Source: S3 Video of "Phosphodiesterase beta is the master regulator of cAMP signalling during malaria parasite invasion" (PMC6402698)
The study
The authors study phosphodiesterase beta (PDEβ), an enzyme predicted to break down cyclic nucleotides, in blood stages of the malaria parasite Plasmodium falciparum. They made a line (PfPDEβΔcatHA) in which rapamycin triggers removal of the enzyme's catalytic domain, and compared treated with untreated parasites at several steps of the blood cycle.

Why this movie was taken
It is a control (replicate 1). The parasites were mock-treated with DMSO, so the gene is intact. Mature schizonts were purified and filmed live in a viewing chamber with a 100x oil objective, and merozoites from each schizont rupture were followed. Single greyscale transmitted-light panel with a relief (DIC-like) look; no fluorescent marker. Methods: one image every 150 ms for 8 min after rupture. The printed clock runs from 0:00:00 to 0:08:35, apparently h:mm:ss; many file frames are repeats. Scale bar 5 µm.

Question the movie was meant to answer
After release from a schizont, what do control merozoites do around red blood cells, and how, if at all, do those cells change?

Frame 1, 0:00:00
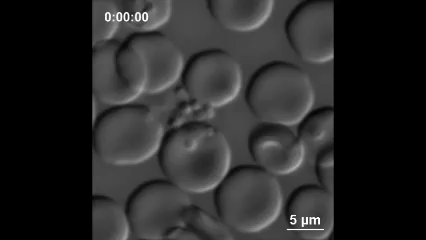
This is the moment of handover between host cells in the *P. falciparum* blood cycle. A schizont has just ruptured, and its merozoites, each roughly 1-1.5 µm long, must enter new red cells within minutes, before they lose infectivity. From other work, a merozoite first sticks loosely through surface proteins, then binds more strongly and pulls on the membrane with its actin-myosin motor, often deforming the host. Apical organelles (micronemes and rhoptries) release adhesins and the RON complex, a tight junction forms, and the parasite drives itself inside; the red cell often turns spiky (echinocytosis) shortly afterwards. Organelle secretion depends on cGMP-activated protein kinase G and calcium, and motility and invasion also require cAMP signalling. PDEβ is predicted to restrain these nucleotides; here its gene is intact, so this movie sets the normal baseline.

No intact schizont remains in the middle of the field. Merozoites lie in a granular cluster, probably mixed with rupture debris, wedged between several red cells. One or two merozoite-sized bodies already appear to lie on the red cell just below the cluster, though a still image cannot separate attachment from overlap. The neighbouring red cells are mostly smooth and rounded, with no spikes or marked deformation, so host responses have not visibly begun.

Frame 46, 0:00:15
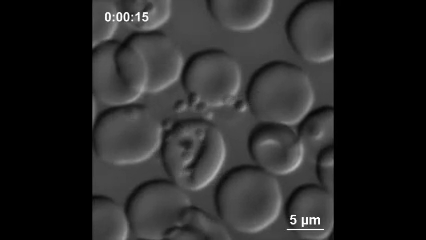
The merozoites have moved from dispersal to active engagement with a host: the cluster has broken into single parasites, and several have reached the red cell just below it. For about the first 10 s, the bodies over this cell change position while its outline stays round, which fits weak, reversible contact. Between roughly 10 and 15 s the cell buckles: a deep furrow crosses its face beside a row of merozoite-sized bodies, and the cell narrows. This timing makes true attachment much more likely than the overlap left open earlier.

In other work, such strong deformation needs EBA and Rh adhesins gripping host receptors, while the parasite's actomyosin motor pulls; membrane wrapping around adherent merozoites may add to it. Several parasites probably act together here. Neighbouring cells stay smooth, even those with merozoites at their edges, which argues for a local, contact-dependent effect rather than a response to released schizont contents. No entry or spiking is visible yet.

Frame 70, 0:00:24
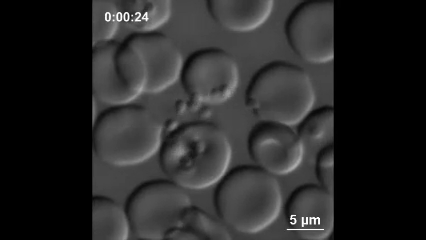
The first host cell is recovering its shape while its merozoites stay on it, and other parasites are engaging new hosts. The furrow shallows from about 18 s and is nearly gone by 22-23 s, leaving a rounder cell. The quick recovery suggests elastic recoil of the spectrin-supported membrane once pulling eases, rather than lasting damage. The merozoites now gather beside a compact dark spot that stays dark as the furrow relaxes. It could be a deep pit, but it looks more like the haemozoin-containing residual body left by the schizont. In other work, deformation often subsides as the merozoite settles apex-down and forms its tight junction. That may be happening here, but weaker pulling without commitment to entry would look similar, and no parasite is clearly sinking in yet.

Merozoites that had already brushed the large cell to the right at about 10-12 s are back at its margin from about 17 s, and the margin becomes locally notched at 21-24 s beside them. Others shift onto the lower rim of the cell above, roughening it. Disturbance appearing where parasites touch supports the contact-dependent reading. No cell is spiky yet.

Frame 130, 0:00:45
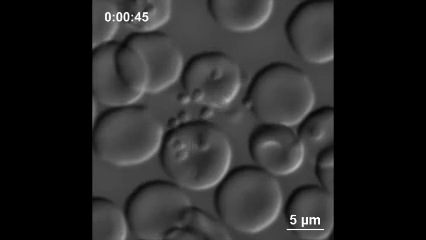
The merozoites are still testing their hosts, and most have not visibly committed to entry. On the first red cell, parasites keep changing position around the dark body, and between about 31 and 38 s the membrane folds again and the outline becomes oval, before smoothing by 42 s. Repeated, milder deformation fits renewed actomyosin pulling followed by elastic recoil. A tight junction should hold a parasite at one site, so this shifting weakens the earlier suggestion that the group was settling. The dark body itself blurs at about 39 s and drifts to the cell's upper edge by 45 s, so it was lying over or under the cell; it is probably the residual body, not a pit.

On the cell above, merozoites move from the rim onto its face, and one shifts a couple of micrometres toward the far side by about 37 s, by gliding, rolling or drift. The lower rim of this cell is flattened and beaded at about 39-42 s, and a shallow hollow lies beside the parasite at 45 s. By contrast, one merozoite holds its place on the large cell's margin from about 23 s, although the notch there has relaxed. It projects less by 42-45 s, which suggests firm attachment and perhaps the start of embedding. No cell is spiky.

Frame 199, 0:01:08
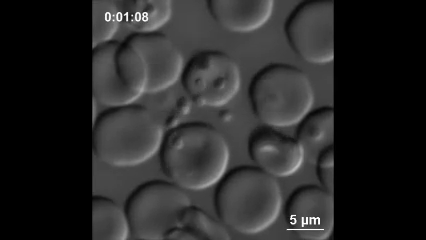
The main contact site shifts from the first red cell to the cell above it. Around 46-50 s that upper cell's face is thrown into a deep diagonal fold beside a parasite, and at 53-54 s its lower rim is drawn out next to a row of merozoites. Its outline is round again by about 60 s, which fits actomyosin pulling and elastic recoil. The dark residual body leaves the first cell at about 47 s and passes over or under the upper cell, reaching its far rim by 65-68 s, so it is not a contact made by a parasite. At 68 s two merozoites sit in small pits on the upper cell; these could be early junctions.

The first cell loses most of its visible parasites, leaving one just inside its edge.

The large cell's marginal merozoite flattens into the membrane: it stops projecting at about 48 s, leaves a double notch until about 60 s, and the margin is smooth by 64-66 s. This is the best candidate for entry so far, though slipping out of focus would look similar. A second merozoite reaches a different part of that margin at 50-57 s and appears over the face by 63 s.

The neighbouring bowl-shaped cell is indented at 65-69 s, with a small dark body between it and the large cell. No cell is spiky.

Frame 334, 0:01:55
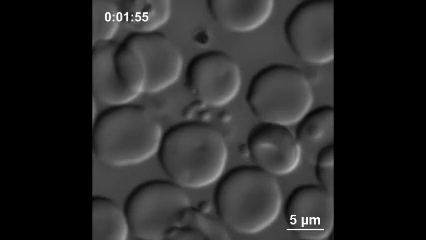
Most visible merozoites lose contact with their hosts, and the red cells relax. On the upper cell, the two parasites in pits stay until about 77 s; one then moves to the lower rim beside the gap by 84 s, whereas the other's mark disappears at 78-79 s. Bodies crowd that rim just afterwards, so release fits, but entry of the second is not excluded. The residual body leaves this cell's far rim by about 102 s as a compact, dark, probably haemozoin-containing clump.

On the first host, the one parasite left near the edge shrinks to a faint, nearly fixed ring by 85-90 s and is lost by about 99 s. It may have entered or gone out of focus. The face is briefly dimpled again at about 101-107 s.

The second merozoite on the large cell crosses its face, emerging at the far rim by about 102 s. It covers roughly 7 µm in 40 s, near 0.2 µm/s, so it passed over or under the cell and did not enter. The corner that forms on this cell at 112-115 s lies where the first, marginal parasite vanished, though one corner does not establish echinocytosis.

A merozoite rests between the large and bowl-shaped cells at 84-98 s, and one touches the bowl-shaped cell at 113-115 s. Its indentation has relaxed by about 72 s.

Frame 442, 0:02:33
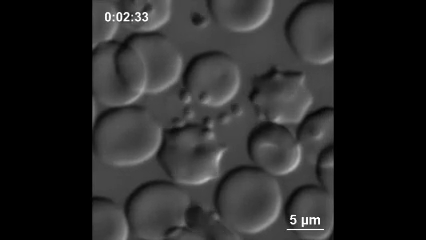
Two contacted red cells now undergo echinocytosis, the host response that in other work usually follows merozoite entry. The large cell leads: its margin is polygonal by about 123-128 s and carries several projections by 140-147 s. The first host flattens along one side by 134 s, develops a spike by about 142 s and has concave margins by 153 s. So the large cell's corner at 115 s, which I left open, was probably the onset. It came about 50-60 s after the marginal parasite vanished at that site, and in other work echinocytosis begins 20-60 s after internalisation (PMC4344246). This strengthens the case for entry there, without showing an internal parasite.

Unlike the earlier furrows, which relaxed within seconds, these spikes build over tens of seconds, even where no merozoite is visible. This suggests a whole-cell change, probably set off by rhoptry discharge. Rhoptry lipids crowding the outer leaflet are one proposed cause; chelating red-cell calcium did not prevent echinocytosis (PMC4344246), and ion and water loss may contribute. Nearby uncontacted cells stay smooth, which argues against a medium-wide effect. The upper cell has not responded despite repeated contact.

Rhoptry discharge without completed invasion can also cause echinocytosis, so entry is not proven. Several merozoites remain outside, some on the first host's rim.

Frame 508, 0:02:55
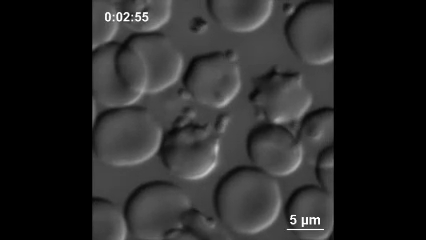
The upper cell has now begun to transform, making it the third contacted host to show echinocytosis. Its outline turns faintly angular around 161-164 s, and by 175 s it is polygonal, so its response was simply slower than in the first two cells. One rim merozoite shifts inward over the face by 164 s, returns to the rim by 168 s, and then apparently rejoins the group in the gap; a small dark mark on the face at 175 s could be another parasite inside, above or below the cell. The body at the upper corner may be a merozoite or a blunt spicule.

The bowl-shaped cell, touched by a merozoite earlier, is also changing: between about 158 and 175 s its sharp hollow fades while its outline stays smooth. It could be swelling, tipping or starting the same membrane change as its neighbours.

The first host changes unevenly: its side spike shortens and its lower margin rounds, while its parasite-facing margin becomes knobbly. Probably membrane remodelling and volume loss are redistributing spicules, although parasites overlapping that edge contribute to its roughness. The large cell stays spiky, so its response is sustained rather than elastic. Most uncontacted neighbours remain smooth, and entry is still unproven.

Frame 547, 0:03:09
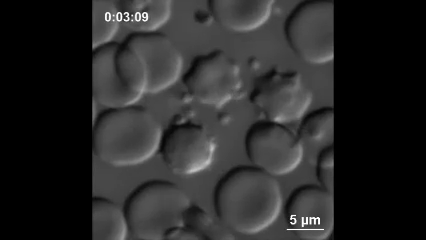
Echinocytosis deepens in the upper cell: its polygonal margin gains distinct notches and small projections, mainly between 185 and 189 s. The body at its upper corner comes away by 177 s and stays free between this cell and the large one, so it was a merozoite or similar-sized particle, not a blunt spicule. The dark mark on the face shifts toward the side near the large cell and fades by about 187 s, so it gives no firm evidence of an internal parasite.

The first host changes abruptly at about 186-187 s, within one second. Its lobed, parasite-facing side disappears, and it becomes rounder and smaller in outline, with roughness along the opposite side. The speed favours tipping or rotation of an already stiffened cell, perhaps with further contraction toward a sphere-like echinocyte.

The bowl-shaped cell loses the last of its hollow by about 187 s, and the edge facing the large cell becomes uneven from about 179 s, so it is probably entering the same response.

In the gap, one of two adjacent merozoites moves to the upper cell's rim around 185 s, while its stationary neighbour remains. Another reaches the rim of the cell beyond the upper one by about 180-190 s. The large cell stays spiky, and most surrounding cells stay smooth.

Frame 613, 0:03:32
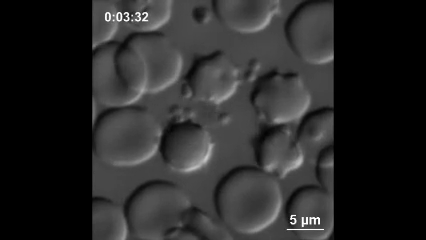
A fourth red cell now becomes spiky: the bowl-shaped cell below the large one. Its outline is still smooth at 193 s, turns angular at 196-201 s, scallops by 205 s, and by 212 s is narrowed, folded and spiky. The spikes appear quickly, but its hollow had been fading since about 160 s, so the whole response is no faster than in the other hosts. A small body, probably a merozoite, sits between it and the large cell throughout, so local parasite contact remains a plausible trigger, although no entry is visible. The deep folding probably combines membrane remodelling with ion and water loss.

The earlier hosts are changing differently. The first loses most remaining roughness and looks nearly spherical, supporting progression toward a sphero-echinocyte. The large cell's outer margin softens while its upper notches persist. The upper cell stays angular; a small mark on its face could be a dimple or a parasite.

One parasite leaves the upper cell's rim by 193 s and appears to join the free body near the large cell. Another sits against the rim of the cell beyond the upper one, which bends locally around it from about 193 s onward, so some merozoites are still active on new hosts.

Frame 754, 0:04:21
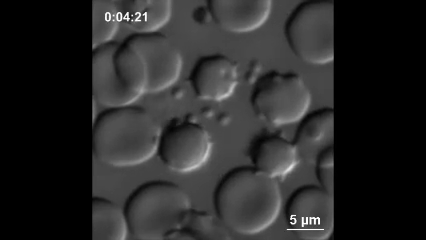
The affected hosts are converging on a compact, crenated form, and no new red cell clearly joins them. The fourth cell changes fastest: its deep fold disappears by 220 s, leaving a smaller, rounder outline with fine projections that persist to 261 s. Refolding of the membrane over a contracting, stiffened cell would explain this, probably with potassium and water loss, though tipping could contribute. The upper cell follows more slowly, its coarse angles giving way to a rounder margin with short spicules. The first host stays nearly spherical and the large cell stays notched, so none visibly recovers.

The small body I linked to the fourth cell stays at the large cell's margin as the fourth rounds away, weakening it as that cell's trigger.

Merozoites remain outside: one leaves the upper cell's rim by about 236 s and lies free, while others gather on the first host's rim without furrowing it. They are probably losing invasive drive, or the rigid host resists deformation. Entry remains unproven.

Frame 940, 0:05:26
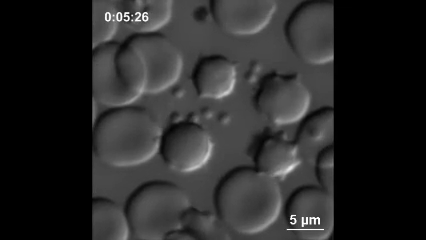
The parasites have entered a quiet phase: most remaining merozoites scarcely move. Two stay on the first host's upper rim, standing out as separate rounded bodies from about 272 s to 326 s, without sinking in or furrowing it. In other work, internalisation takes about 10 s once it starts (PMC4344246), so these two are probably stuck or spent. About seven merozoite-sized bodies remain outside; a schizont typically makes 16-32, so others could have entered cells, but drift or loss of focus could equally hide them.

The cell beyond the upper one, whose rim bent around a merozoite earlier, becomes uneven there from about 289 s and angular by 307-325 s. This may be a mild fifth response, but only part of this cell is in view and unseen contact could do the same.

The four echinocytes persist, which rules out simple elastic deformation and fits a lasting membrane or volume disturbance. The upper cell loses its face marks by about 283 s while its nearby margin smooths, so those were more likely spicules than parasites. The fourth cell's projections become coarser, so my reading of convergence on one compact form was too simple. The first stays nearly spherical and the large cell notched. None has recovered.

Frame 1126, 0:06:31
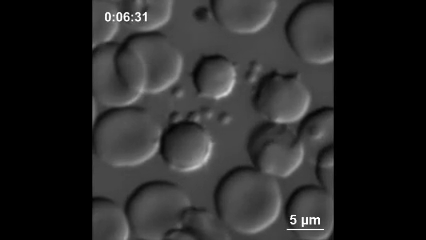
The fourth red cell is now recovering from echinocytosis, although it was the last of the four to spike. Its projections shorten by about 348 s, merge into broad folds by 359 s, and give way to a smooth, expanding margin between 359 and 380 s. By 391 s it is wider and cup-like, with a deep hollow facing the large cell, so it has not fully regained its earlier form.

Its spectrin-supported membrane has evidently kept its elasticity. One proposed route is that flippases move excess lipid out of the outer leaflet, easing the outward bending (PMC4344246); unfolding or tipping may also widen the outline. Recovery starting only about 2.5 min after the first spikes weakens my inference of a lasting disturbance, at least here. It does not show whether a parasite entered, since none is clear inside.

The upper cell's margin smooths slightly but keeps fine spicules, the large cell stays notched and the first nearly spherical. The uneven rim of the cell beyond the upper one rounds somewhat from about 370 s. The external merozoites hardly move, consistent with being stuck or spent.

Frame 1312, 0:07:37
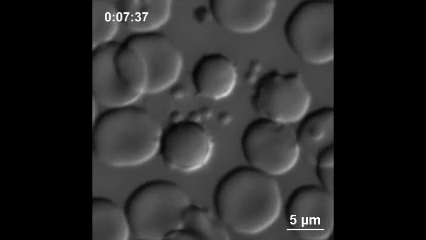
The fourth red cell completes most of its recovery, so the cup I described was an intermediate stage. Its hollow persists to about 414 s, becomes shallower by 424 s, is faint at 435 s and has nearly gone by 446 s, leaving a smooth, rounded disc. This gradual refilling, about four minutes after the first spikes, fits a spectrin-supported membrane unfolding as its lipid balance and water content are restored, though slow tipping of the cup could contribute. In other work, infected echinocytes return to a disc after 5-10 min, whereas cells in which invasion was blocked after rhoptry release often failed to recover quickly, even by 30 min (PMC4344246). This recovery is a little fast but fits entry better than a blocked attempt, without proving it.

A small dark mark remains at its margin beside the large cell. It could be a parasite, a residual dimple or the body earlier seen at that contact.

The other three hosts barely change: the upper cell keeps fine spicules, the large cell its notches and the first its near-spherical form. Recovery is therefore cell-specific, perhaps reflecting how strongly each was perturbed. The merozoites on and near the first host's rim stay outside, further supporting the view that they are stuck or spent.

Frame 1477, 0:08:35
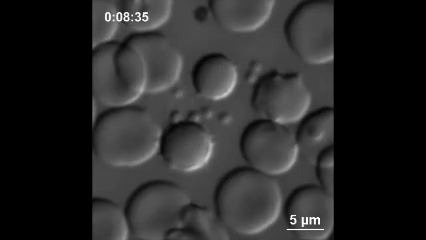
The upper cell loses most of its remaining spicules without widening: the point facing the gap shortens gradually and the one nearest the large cell is barely visible by 515 s. The cell stays compact and nearly spherical, so this looks more like progression toward a sphero-echinocyte than recovery. Probably its membrane is being drawn into the body, or shed as vesicles too small to see, while its lipid and water balance remain disturbed.

The fourth cell contrasts with it, staying a smooth, broad disc for about a minute, so its recovery is stable. Its marginal mark grows fainter, which favours a residual dimple, though a parasite moving out of focus would look similar. The first host keeps a few short spicules, and the large cell keeps its main notches while its left margin softens slightly. These three have been altered for about 5.5-6.5 min, still within the 5-10 min seen after normal invasion (PMC4344246), so their lack of recovery does not yet mean failed entry.

The merozoites beside the first host still do not enter. The control parasites therefore deformed contacted cells, and four cells underwent echinocytosis with different outcomes, but this movie never clearly resolves an internalised parasite.

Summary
*P. falciparum* merozoites released by a ruptured schizont must find and enter new red cells within minutes, using adhesins and an actin-myosin motor. Here they dispersed within 15 s and worked the nearest host hardest, furrowing it at about 12-16 s. It rounded by 23 s and folded again at 31-38 s, showing elastic recoil of its spectrin-supported membrane. Activity then moved to the upper cell, which folded at 46-50 s and carried parasites in pits until about 77 s. On the large cell, one merozoite held its place from 23 s and vanished into the margin at 48-64 s, while a second crossed the face (63-102 s). A dark clump, probably the haemozoin-containing residual body, drifted past the first and upper cells until about 102 s.

From about 112 s a slower, sustained response began. The large cell became spiky, followed by the first host (134-153 s), the upper cell (161-175 s) and a fourth cell, which lost its hollow from about 160 s and spiked at 196-212 s. Rhoptry discharge is the probable trigger; outer-leaflet lipid and water loss may both contribute. A fifth, partly visible cell became mildly angular from about 289 s. The fourth cell recovered a smooth disc between about 348 and 446 s. The first and upper cells became compact and nearly spherical, and the large cell stayed notched. About seven merozoites remained outside, barely moving.

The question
Control merozoites touch, release and re-contact several red cells. Contacted cells first deform briefly, then undergo echinocytosis, from which one recovers by 8:35. The movie answers the question partly. Contact and deformation are clear at 0:12-1:08, echinocytosis at 2:20-3:32, and the different outcomes at 5:26-8:35. Most neighbours stay smooth, which supports a parasite-dependent cause over a general effect of the medium.

Invasion is suggested but not demonstrated. The large cell's first corner formed where its marginal parasite had vanished 50-60 s earlier, matching the 20-60 s between entry and echinocytosis in other work (PMC4344246). However, no parasite is clear inside, and echinocytosis can follow failed invasion. One control rupture also cannot show what PDEβ does; that needs the rapamycin-treated parasites and replicates.

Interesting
1. Deformation strength did not predict response order. The first host buckled most but spiked after the large cell, which was only notched. In other work, strong deformation was commoner before success in one study (PMC4344246) and commoner in failed attempts in another (PMC7644091), and blocking the motor did not stop echinocytosis. Pulling and echinocytosis may therefore be separate steps, the second perhaps set by rhoptry discharge. Confidence is high for the order, low for the cause. Test with calcium and rhoptry-secretion reporters, with and without cytochalasin D.

2. Hosts diverged after spiking. Between 100 s and the end, the first cell narrowed from about 9 to 7 µm and the upper from about 8 to 6 µm, whereas the fourth regained a disc about 8 µm wide. Multiple parasite hits, or rhoptry release without entry, could cause greater membrane or volume disturbance; the film ends too early to know whether these cells recover. Confidence is high for the divergence, low for the explanation. Test with longer filming, three-dimensional volume and membrane-area imaging, counting fluorescent merozoites per host, and Gardos-channel inhibitors.

3. Merozoites stayed beside the first host for over three minutes without furrowing it. They may be spent or stuck to the glass, or the altered host may resist. Confidence is high that they stayed outside, low on why. Test by moving them to fresh red cells with optical tweezers, and offering fresh merozoites to the echinocyte.

